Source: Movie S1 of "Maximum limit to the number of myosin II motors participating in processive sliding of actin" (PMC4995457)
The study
The authors coat a nitrocellulose surface with heavy meromyosin (HMM, a myosin II fragment) from chicken pectoralis muscle, let fluorescent actin filaments bind, add ATP, and examine the filaments at different HMM densities and ATP concentrations. There are no cells.

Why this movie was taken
It is the example of a very high HMM concentration (1000 µg/ml incubation solution) with 2 mM ATP, at 30 °C. Bright objects are actin filaments labelled with TRITC-phalloidin; HMM is not labelled and cannot be seen. Before ATP, most filaments were longer than 5 µm. In the standard protocol, recording begins after five minutes with ATP. Single panel, wide-field fluorescence, 60X objective, acquired at 20 frames per second (50 ms per frame); 200 frames, so about 10 s if every frame was kept. No clock or scale bar is visible in the frames shown.

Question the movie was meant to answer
At this HMM density and ATP concentration, what lengths are the actin filaments, and how, if at all, do they move?

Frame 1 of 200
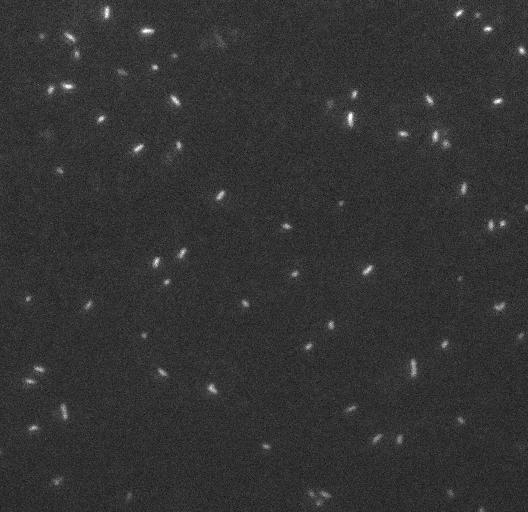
Heavy meromyosin heads fixed to the surface hold actin filaments and, once ATP is present, cycle through binding, power stroke and ATP-driven release. Because each filament is polar, heads all around it normally drive it pointed end first along its own axis. This experiment packs the surface with motors and supplies 2 mM ATP, asking whether so many heads together propel a filament smoothly, hold it back or tear it apart.

The actin is already in short pieces. Nearly every TRITC-phalloidin-labelled filament is a stubby rod or a spot close to the resolution limit, only a few are clearly elongated, and none is a long, winding filament. As most exceeded 5 µm before ATP, this fits breakage during the minutes before recording, probably because neighbouring heads, variously oriented, pull unevenly and strain the filament until it snaps. Selective loss of long filaments could contribute, and one frame cannot exclude it.

The rods point in all directions, as expected if randomly placed motors impose no common track. Most are sharp, so they lie near the surface; the few faint, diffuse patches are probably actin above the focal plane, loosely held or free. Whether the fragments are gliding, stalled or diffusing cannot be read from a still frame.

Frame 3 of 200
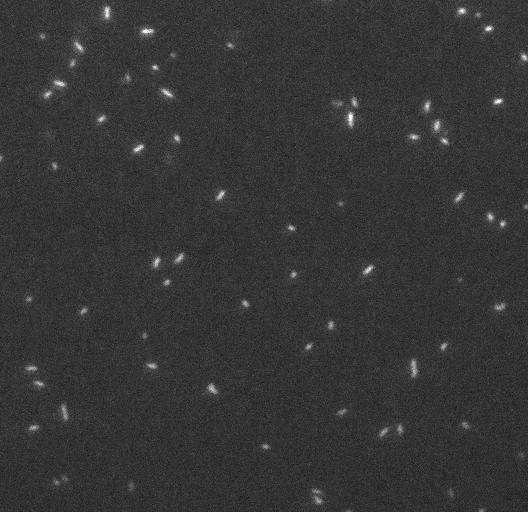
Within about 0.1 s, heavy meromyosin drives many fragments along the surface while holding others still. The moving rods advance along their own axes by roughly one body length, keeping the same heading through both frame steps, which fits motor-driven gliding better than random diffusion. Close neighbours pass in opposite directions beside motionless rods, excluding stage drift; each fragment's own polarity probably sets its heading. Several swing as they advance, since a short filament has few heads constraining its leading tip.

Many rods do not move, including the two most elongated ones. At 2 mM ATP, working heads should release quickly, so damaged heads that ignore ATP are a likely anchor, and a longer filament meets more of them. That is inference.

One diffuse patch near the top edge gives way to a compact spot, probably loosely held actin settling onto the motors. No filament clearly breaks, so fragmentation largely preceded recording.

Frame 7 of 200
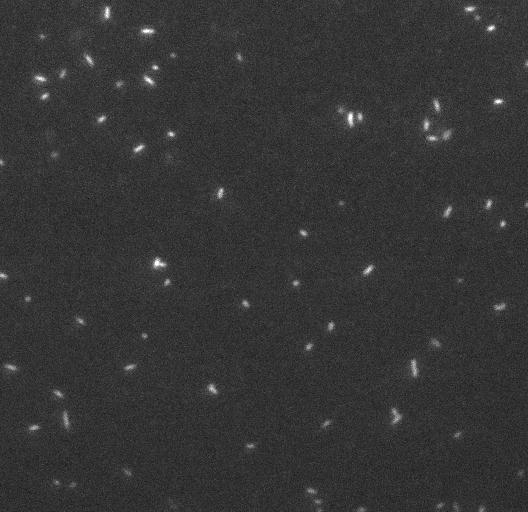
Heavy meromyosin keeps the free fragments gliding at a steady pace: several cover nearly equal distances in each 50 ms step and advance one to two body lengths in 0.2 s. That persistence strengthens the case for many heads acting in relay rather than diffusion. At upper right, two rods slide past each other in opposite directions, as expected if each follows its own polarity.

My earlier note counted both most elongated rods as held, but the lower-left one begins sliding lengthwise midway through the interval, so its hold was reversible. The other stays put. A rod left of centre swings about nearly the same spot without travelling, suggesting one persistent attachment, perhaps an ATP-insensitive head, while other heads push it round.

Left of centre, a moving fragment turns and runs into a stationary one; at lower right, two converge into a V. The contacts could be crossings, and joining is not shown. No rod visibly breaks.

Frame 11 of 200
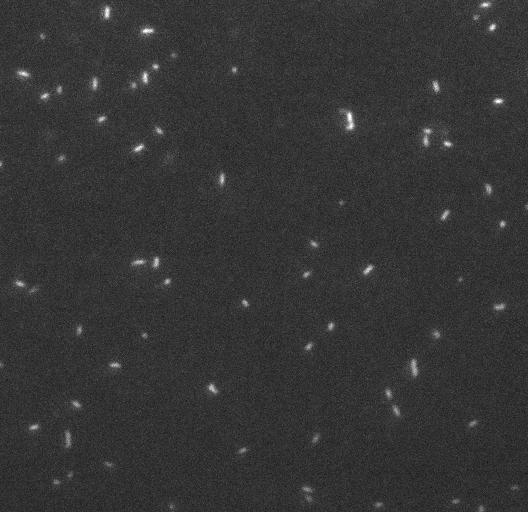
Heavy meromyosin keeps carrying fragments over the surface, and last interval's contacts now prove to be crossings. Left of centre, the moving rod overlaps the stationary one, emerges on its far side and glides on, while the stationary rod stays put. The lower-right V also resolves into two rods that separate without visibly tearing each other. Rods this short probably cross easily because heads along the surface regain hold beyond the obstacle. A new contact forms right of centre at upper level, where a fragment slides along a bright stationary rod to its lower end; its outcome is unresolved.

Holding again proves reversible: a rod above and left of centre barely shifts at first, then advances lengthwise in larger steps, as if a resisting attachment had let go. The elongated lower-left filament keeps sliding, while the lower-right one remains held, so length alone does not decide. A rod at upper left rotates almost in place, again suggesting a pivot. No filament visibly breaks.

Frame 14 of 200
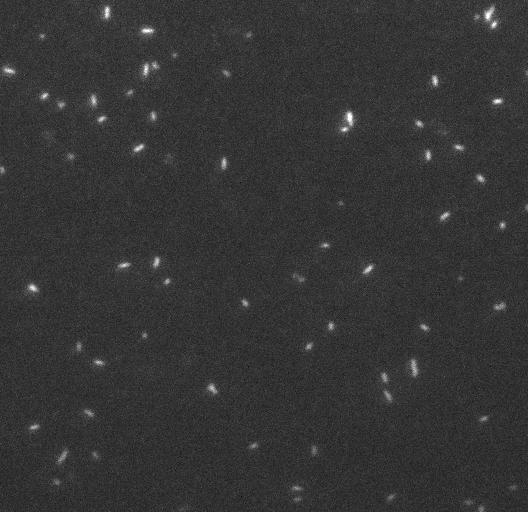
Heavy meromyosin drives the free fragments at nearly one speed, on all headings and with little regard to length. Separate rods, and the elongated lower-left filament as it veers, cover similar distances in 0.15 s; the two lower-right rods now travel in tandem. In other work, sliding speed stops rising once enough heads reach the filament, at a level set by both how fast heads bind and how fast they let go [PMC8560993], so on so dense a surface different fragments should nearly share a speed. Held rods, including the elongated lower-right filament, remain put, so holding looks like a separate state, not slow gliding.

Right of centre, a small piece separates from the lower end of the bright stationary rod. It is probably the fragment that slid along it, leaving, but their overlap hides whether anything broke. New overlaps form at the left edge and upper right; their combined brightness is not evidence of joining.

Just right of centre, a faint fragment blurs, compacts and spreads again, probably because only one or few heads hold it and it swings between exposures.

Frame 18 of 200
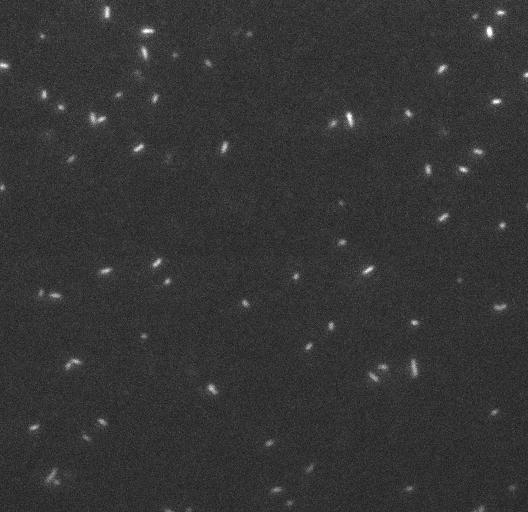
Heavy meromyosin carries the overlapping fragments through and past one another, so last interval's contacts now read as crossings. The left-edge pair separates into two rods, and the upper-right rods leave in different directions. Right of centre, the small piece moves away from the bright rod without visibly shortening it, favouring a passing fragment over a break. That piece blurs as it leaves and then sharpens, as if briefly held by few heads.

The lower-right tandem breaks up: the leading rod advances less while turning, and the follower veers past it. Sharing a path was therefore probably coincidence, not coupling.

Left of centre, one rod reorients almost in place while a neighbour glides away, again suggesting local anchoring. Other anchored rods, including the elongated lower-right filament, stay put. New contacts form at upper left and lower left, one involving the sliding elongated filament; their outcomes are unresolved, and no break is evident.

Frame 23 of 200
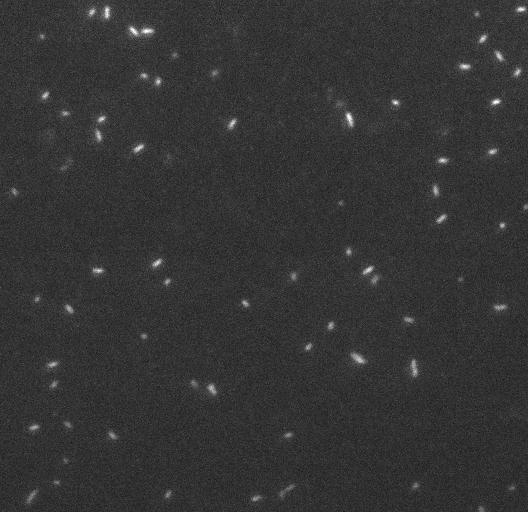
Heavy meromyosin's hold on small actin pieces looks changeable. Right of centre, the piece that left the bright held rod fades into diffuse patches, probably after most heads let go. Loose actin does the reverse beside another held rod right of centre and next to the bright rod low and left of centre, sharpening into compact spots as motors apparently catch it.

Gliding continues past obstacles. The elongated lower-left filament crosses a small piece that stays behind, and the moving rod at upper left slides clear of its neighbour. A very bright upper-right rod resolves into two, best read as separating overlap. At left, a V parts into two diverging rods; they had glided in separately from different sides, so this too is a crossing, not a filament breaking at a bend.

The lower-right pair converges into one longer object that advances together. They meet as two separate rods, so overlap on a similar heading explains this without any joining. The elongated lower-right filament remains held.

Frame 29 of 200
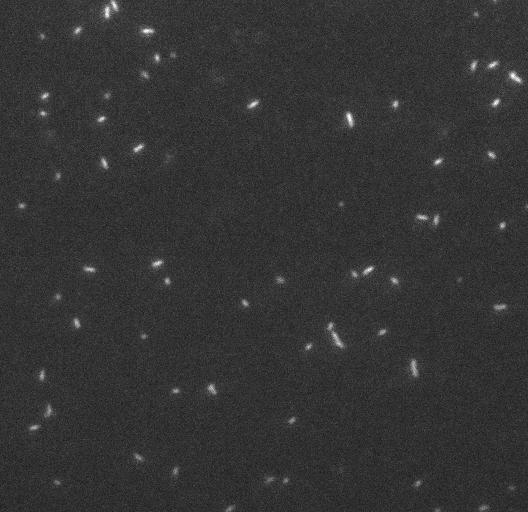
Heavy meromyosin both recaptures actin and lets it go. At left, above centre, a blurred fragment sharpens within about 0.05 s and then moves off at roughly half the common pace; the piece caught beside the held rod right of centre travels away at a livelier rate, so capture can lead straight into propulsion. Conversely, a compact spot near the top, left of centre, spreads into a faint patch, and the patches left above the bright held rod vanish, supporting release by most heads.

Many rods share one steady speed, but others left of and near centre creep more slowly. My split between held and full-speed gliding was too sharp; a few resisting heads probably add drag without stopping them.

At right, two rods meet and separate. A bottom-centre object shortens, forms a V and parts, more like rods crossing than a break. The lower-right travelling object becomes longer and thinner, perhaps overlapping rods sliding apart, and reaches a stationary piece. The elongated lower-left filament glides out of view.

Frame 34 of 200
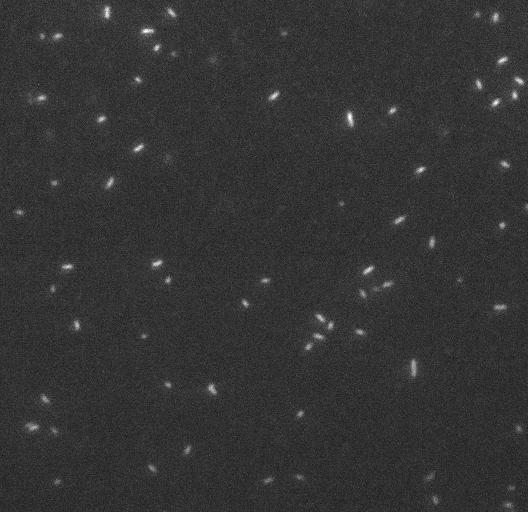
Heavy meromyosin propels each fragment separately, even when fragments line up. The long lower-right object resolves into two rods at the stationary piece: one crosses and leaves it behind, while the other veers alongside. Two rods had gone into that object, so separating overlap is the simplest reading, although brief joining cannot be ruled out. At upper right, a very bright rod likewise opens into two dimmer, diverging rods, as overlapping filaments would.

At lower left, a bent object parts into two small pieces and one reaches a neighbouring rod. Two fragments had glided in from different sides before overlapping, so this is another crossing rather than a filament snapping at its bend.

Capture and release continue. At upper left, one small piece fades to a patch beside a sharp rod. Right of centre, another blurs for about 0.1 s, then sharpens with a faint patch beside it, probably as heads regain their grip. Free rods elsewhere keep their steady speed, and the elongated lower-right filament stays held.

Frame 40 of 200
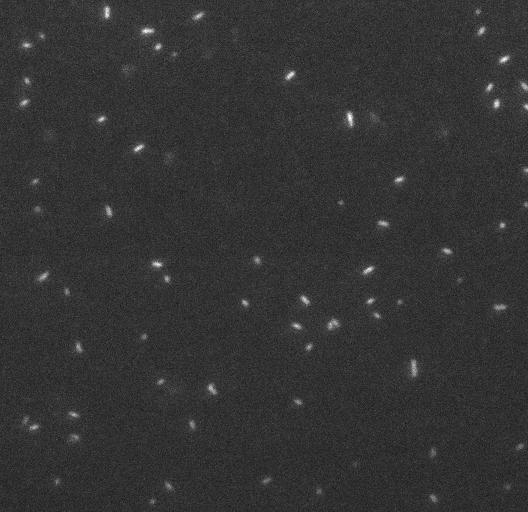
Heavy meromyosin loses some fragments while it is still propelling them. One piece glides toward the bright held rod, shortens to a spot, slows slightly, then blurs into a faint patch within about 0.1 s. Probably one end lifts first, leaving too few heads to hold the rest. A fragment at upper left also sharpens briefly, then blurs out.

Recapture continues. At far upper left, the faded patch condenses and heads away from the rod beside it. Right of centre, the patch beside the moving rod drifts off and sharpens into a spot, so it is a separate piece. At lower left of centre, a fragment moves one way, blurs, then sharpens and moves back. Since polarity sets direction, it probably rebound in a new orientation, though a pivot could look similar.

Free rods keep their pace, and one turns nearly a right angle before gliding on. The elongated lower-right filament stays held, and no break is clear.

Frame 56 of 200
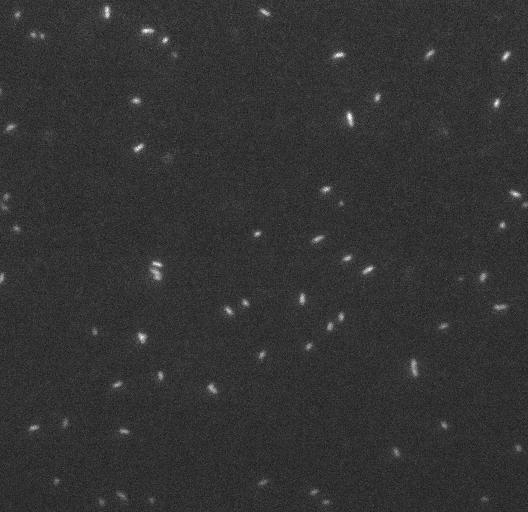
Heavy meromyosin switches individual fragments between holding, dragging and free gliding within this 0.8 s. An upper-left rod, held since the first frame, ends its hold of about 2.3 s and glides off. Near centre, a piece glides, then abruptly slows to a creep while its neighbour keeps full pace the opposite way. A few resisting heads letting go or catching on would explain both.

The fragment I described as lost beside the bright held rod was probably only loosened: a piece sharpens there within 0.15 s, moves away, blurs, then sharpens again and travels back, as if it had rebound facing the other way. A second loose piece could look the same.

Just right of centre, the bright cluster resolves into a stationary piece and one that glides off. A nearby rod swings through many angles without travelling, supporting a flexible single attachment. Left of centre, gliders reach a held rod and a held spot; those contacts are unresolved. The elongated filament stays held, and no break is clear.

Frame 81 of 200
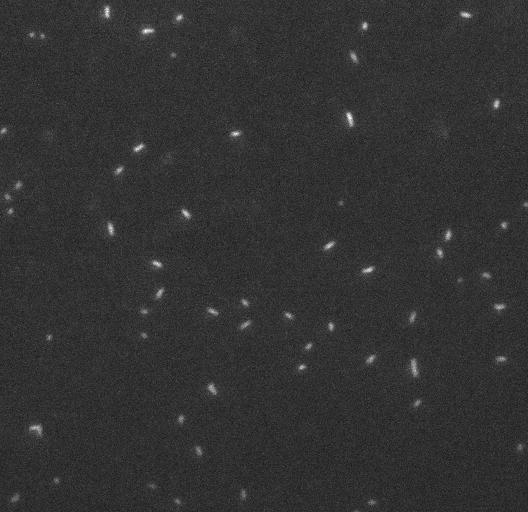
Heavy meromyosin carries fragments past obstacles without visibly breaking them, so last interval's contacts left of centre resolve as crossings. One rod leaves the held spot behind and glides off. Beneath the held rod, the cluster parts into a rod that travels away and a small piece that blurs to a patch. A break is unlikely there, because the small piece already lay beneath the held rod before the glider arrived. A spot later sharpens nearby, perhaps the same actin recaptured.

Holding ends in two ways. A spot near the top left sits for about 0.8 s, then creeps off at roughly half the free pace, as if some resisting heads still drag. A piece near centre swings in place for about 1 s, then vanishes within 0.2 s with no glider to account for it, probably because its few attachments failed together.

At lower left, a glider meets a held rod and together they look like one bent filament, showing how easily overlap imitates a bend. The elongated filament stays held.

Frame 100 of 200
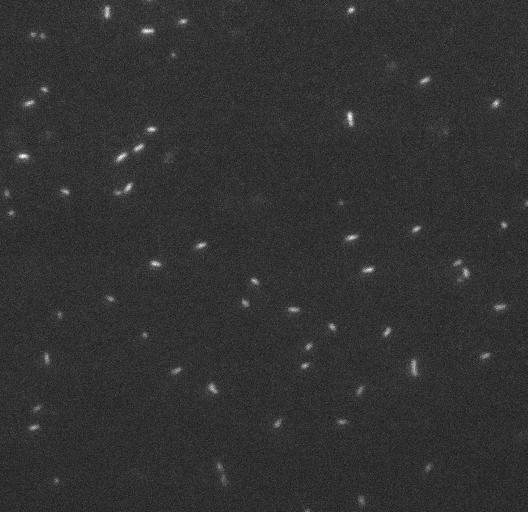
Heavy meromyosin stops and restarts whole fragments within tenths of a second. A rod beneath the held rod left of centre pauses for about 0.35 s, then resumes nearly the same heading. Two gliders stall for the rest of the interval: one beside a faint spot at right, another right of centre just after passing a neighbour. Some stationary pieces may mark patches of ATP-insensitive heads that also catch passing actin.

At left, two gliders meet and three objects emerge, two rods and a spot left behind. Both rods leave about as bright as they arrived, so neither lost a noticeable length; the spot is extra actin, probably the faint patch that lay nearby and was caught as the gliders passed. This is capture, not breakage.

Release and recapture continue: a spot left of centre blurs, drifts for about 0.5 s and sharpens elsewhere, while a right-hand glider blurs, then sharpens slightly back along its path. The lower-left bent object separates into a departing glider and a rod that stays, confirming a crossing. The elongated filament remains held.

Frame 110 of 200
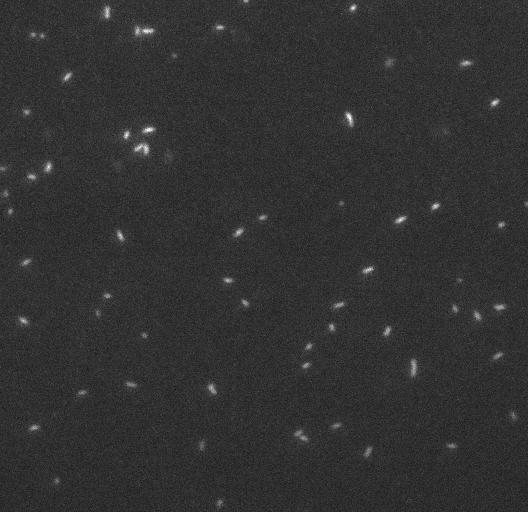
Heavy meromyosin frees a firmly held filament. The rod left of centre that had stayed put since the first frame, about 5 s, slides off lengthwise and soon reaches full pace with no other filament touching it, probably as its last resisting heads detached. A hold of seconds can therefore still be reversible.

Gliders cross another anchored rod, upper left of centre, without dislodging it: one passes over and continues at a similar heading, while another arrives to form a V, so passing actin apparently does not break that attachment. At bottom centre, two in-line rods merge into a compact patch, then leave in opposite directions, favouring a crossing over a break.

The glider stalled beside the faint right-hand spot also departs, leaving the spot behind, and a near-centre rod waits about 0.25 s before gliding off.

Near centre, a diffuse patch condenses into a moving rod. At left, another fragment blurs for about 0.1 s, then sharpens farther along its path, so a weakened grip need not mean complete release. Contacts near the top left and at lower centre remain unresolved, and the elongated filament stays held.

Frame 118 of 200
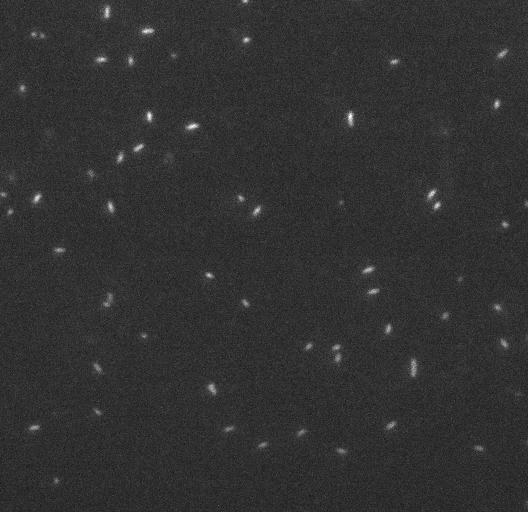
Heavy meromyosin again carries fragments through their contacts. Left of centre, the arm of the V glides off while the held rod stays put. Near the top left, a rod likewise leaves a held partner behind, and the lower-centre contact separates into two rods travelling opposite ways. All three are best read as crossings; no break is evident. At right, a glider veers alongside a stationary rod instead, still at full pace.

Below and right of centre, a piece held since the first frame, about 5.5 s, lets go and meets another that had itself been stalled for about 1.5 s. They overlap and the newcomer stops there while the freed piece slows, as if local resisting heads caught both.

Two short right-hand rods swing almost in place, while the elongated filament keeps both position and angle. One attachment would allow pivoting, so the elongated filament is probably gripped at several points.

Capture and propulsion can be separate: at upper right, a diffuse patch compacts into a rod but barely travels. Conversely, a left-hand glider blurs into a patch within about 0.05 s, as if its few heads let go together. A new contact left of centre remains unresolved.

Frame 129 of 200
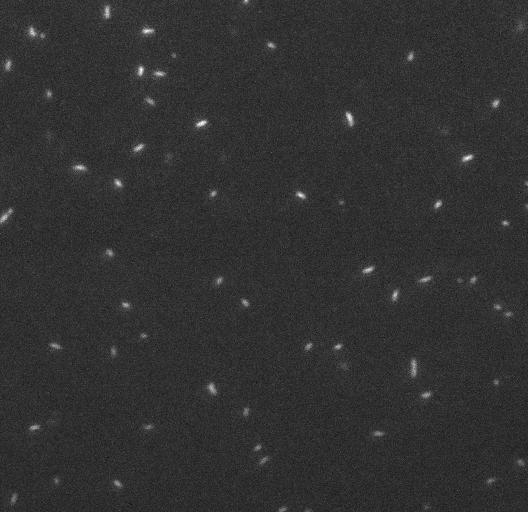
Heavy meromyosin restarts held actin without any visible contact. A rod near the top, left of centre, glides off after about 0.3 s in place; another right of centre, stalled when it passed a neighbour, ends a hold of about 1.7 s and moves off at full pace, as if its last resisting heads detached. Conversely, a glider upper left of centre slows to a creep and turns almost in place, probably because such a head caught it.

Crowding does not disturb propulsion. At upper left, three gliders with different headings cross within 0.3 s and keep their pace. At the left edge, an apparent long filament is best read as a rod sliding off a small held piece, not joining.

The contact below and right of centre comes apart: the newcomer stays where it stopped, while the freed piece creeps out and then fades to a patch, probably as its heads let go. A held spot left of centre blurs, then sharpens at a new angle and travels, again linking recapture to propulsion. The other contact loses one partner to blur, so it stays unresolved. The elongated filament remains held, and no break is clear.

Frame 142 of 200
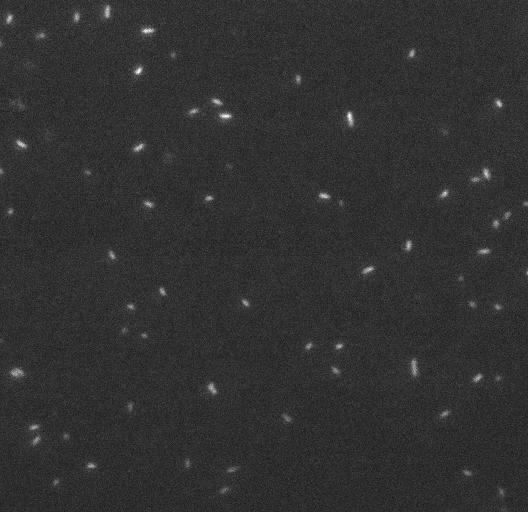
Heavy meromyosin lets held actin go and regrips loose actin within the same 0.65 s. A bright rod upper left of centre and another near centre sit for at least 0.3 s, then glide off at full pace, untouched by neighbours, as if their last resisting heads detached. The opposite happens at upper left, where two separate gliders blur to patches within about 0.2 s, probably through independent loss of grip. Left of centre, a diffuse patch condenses to a spot but only creeps, again showing that capture need not give full propulsion; another patch low near centre sharpens into a rod.

Below and left of centre, a small piece leaves a held spot, slows and nearly stops. Two small pieces had already been side by side there before one blurred out of sight, so separating overlap is likelier than a break.

At right, one glider turns about a right angle and crosses another, while a third passes a held piece without moving it. The elongated filament remains held.

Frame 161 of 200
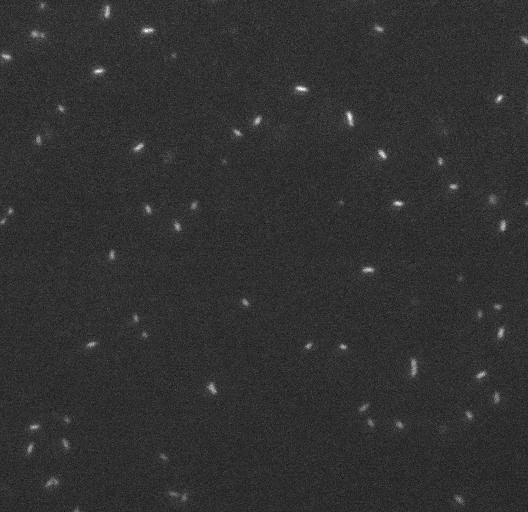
Heavy meromyosin lets neighbouring fragments change state independently. Upper left of centre, three gliders set off in roughly the same direction at similar pace. The two rear ones slow almost to a stop, one swinging in place, while the brightest slows briefly and then resumes. Resisting heads probably catch each separately, since a shared cause such as local ATP loss should slow all three together.

Release also varies. A bright rod farther left, which had been pivoting almost in place for a little over 1 s, glides off, while another left of centre only begins to creep. Beside it, a glider turns sharply and passes at close range, as expected if few heads steer so short a tip.

Near centre, a glider crosses a held spot without moving it. A glider descending at upper centre and a rod at right both blur to patches, probably losing their grip, whereas patchy actin at upper left condenses and moves off slowly. Head-on gliders at lower left overlap and separate. The elongated filament stays held, and no break is clear.

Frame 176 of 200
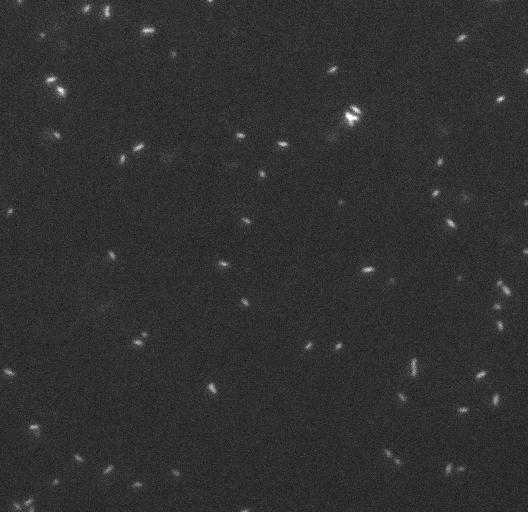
Heavy meromyosin brings three bright fragments together without visibly breaking any. Right of upper centre, one glider closes on the held rod after a pause of about 0.1 s, while another approaches from the opposite side and slows to a creep beside it. The very bright cluster is best read as overlap, and its outcome is unresolved. At upper left, two head-on gliders cross and separate as a smaller piece joins them, probably hidden in the overlap.

Stalls still begin and end locally. Of the three gliders I described upper left of centre, the one swinging in place now glides off, and its neighbour stays. At lower left of centre, a glider stops beside a held spot, supporting locally resistant patches of heads; nearby, another fades to a patch, probably as its grip fails. A glider at upper left curls through nearly a U-turn, as expected if few heads steer its tip. The elongated filament stays held.

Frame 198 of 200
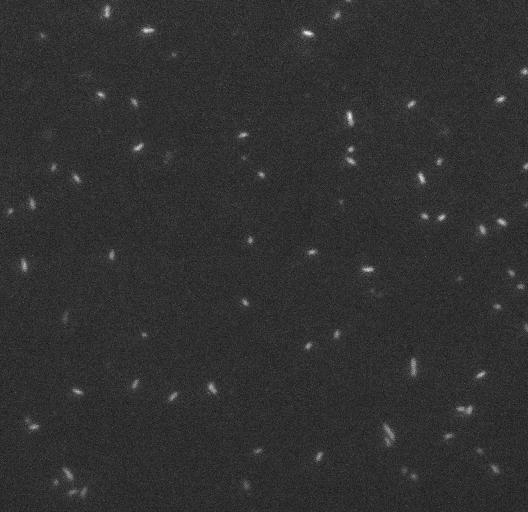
Heavy meromyosin carries two fragments out of last interval's bright cluster at full pace, leaving the held rod in place with no obvious shortening, so the cluster was overlap rather than breakage. A diffuse patch beside it sharpens within 0.2 s into a spot that barely travels, as if resisting heads caught it.

Stalling is again temporary for some pieces. The glider stopped beside the spot at lower left of centre leaves, while the spot stays. At right, a condensing patch glides briefly and stops near another newly stalled piece, still compatible with local resistant heads. Left of centre, a fragment slows, then retraces its path; because polarity fixes its direction, it probably let go and rebound facing the other way, or turned sharply between exposures.

Gliders overlap right of bottom centre, unresolved. The elongated filament stays held. Across roughly 10 s, short actin pieces glide, stall and loosen, with no confirmed break.

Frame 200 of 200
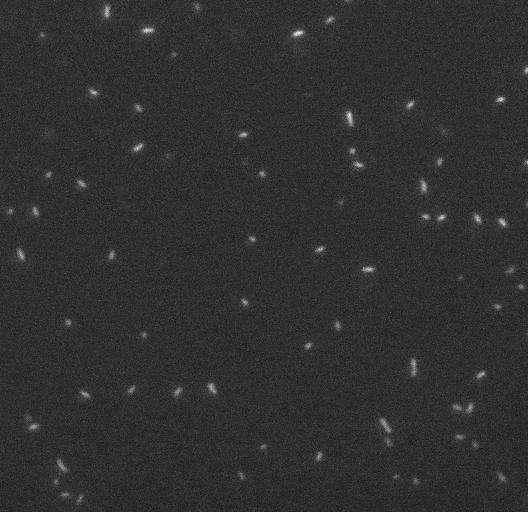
Heavy meromyosin keeps driving the free fragments in this last 0.1 s, and one contact right of bottom centre comes apart. Its longer rod glides off lengthwise while the small piece stays put; the rod does not look clearly shorter, so separating overlap is likelier than breakage. The bright rod near the top centre swings its axis steadily as it advances, as expected if few heads steer so short a filament.

Grip also changes at this pace. At left, a diffuse patch condenses to a spot, probably as heads catch it, while faint actin below the held rod right of centre vanishes, probably diffusing out of focus. The elongated filament never lets go.

This movie therefore shows short actin that is about evenly divided at any moment: roughly two fifths glide, about as many are held, and the rest creep. The missing long filaments fit motor-driven fragmentation before recording, but no confirmed break shows how it happened.

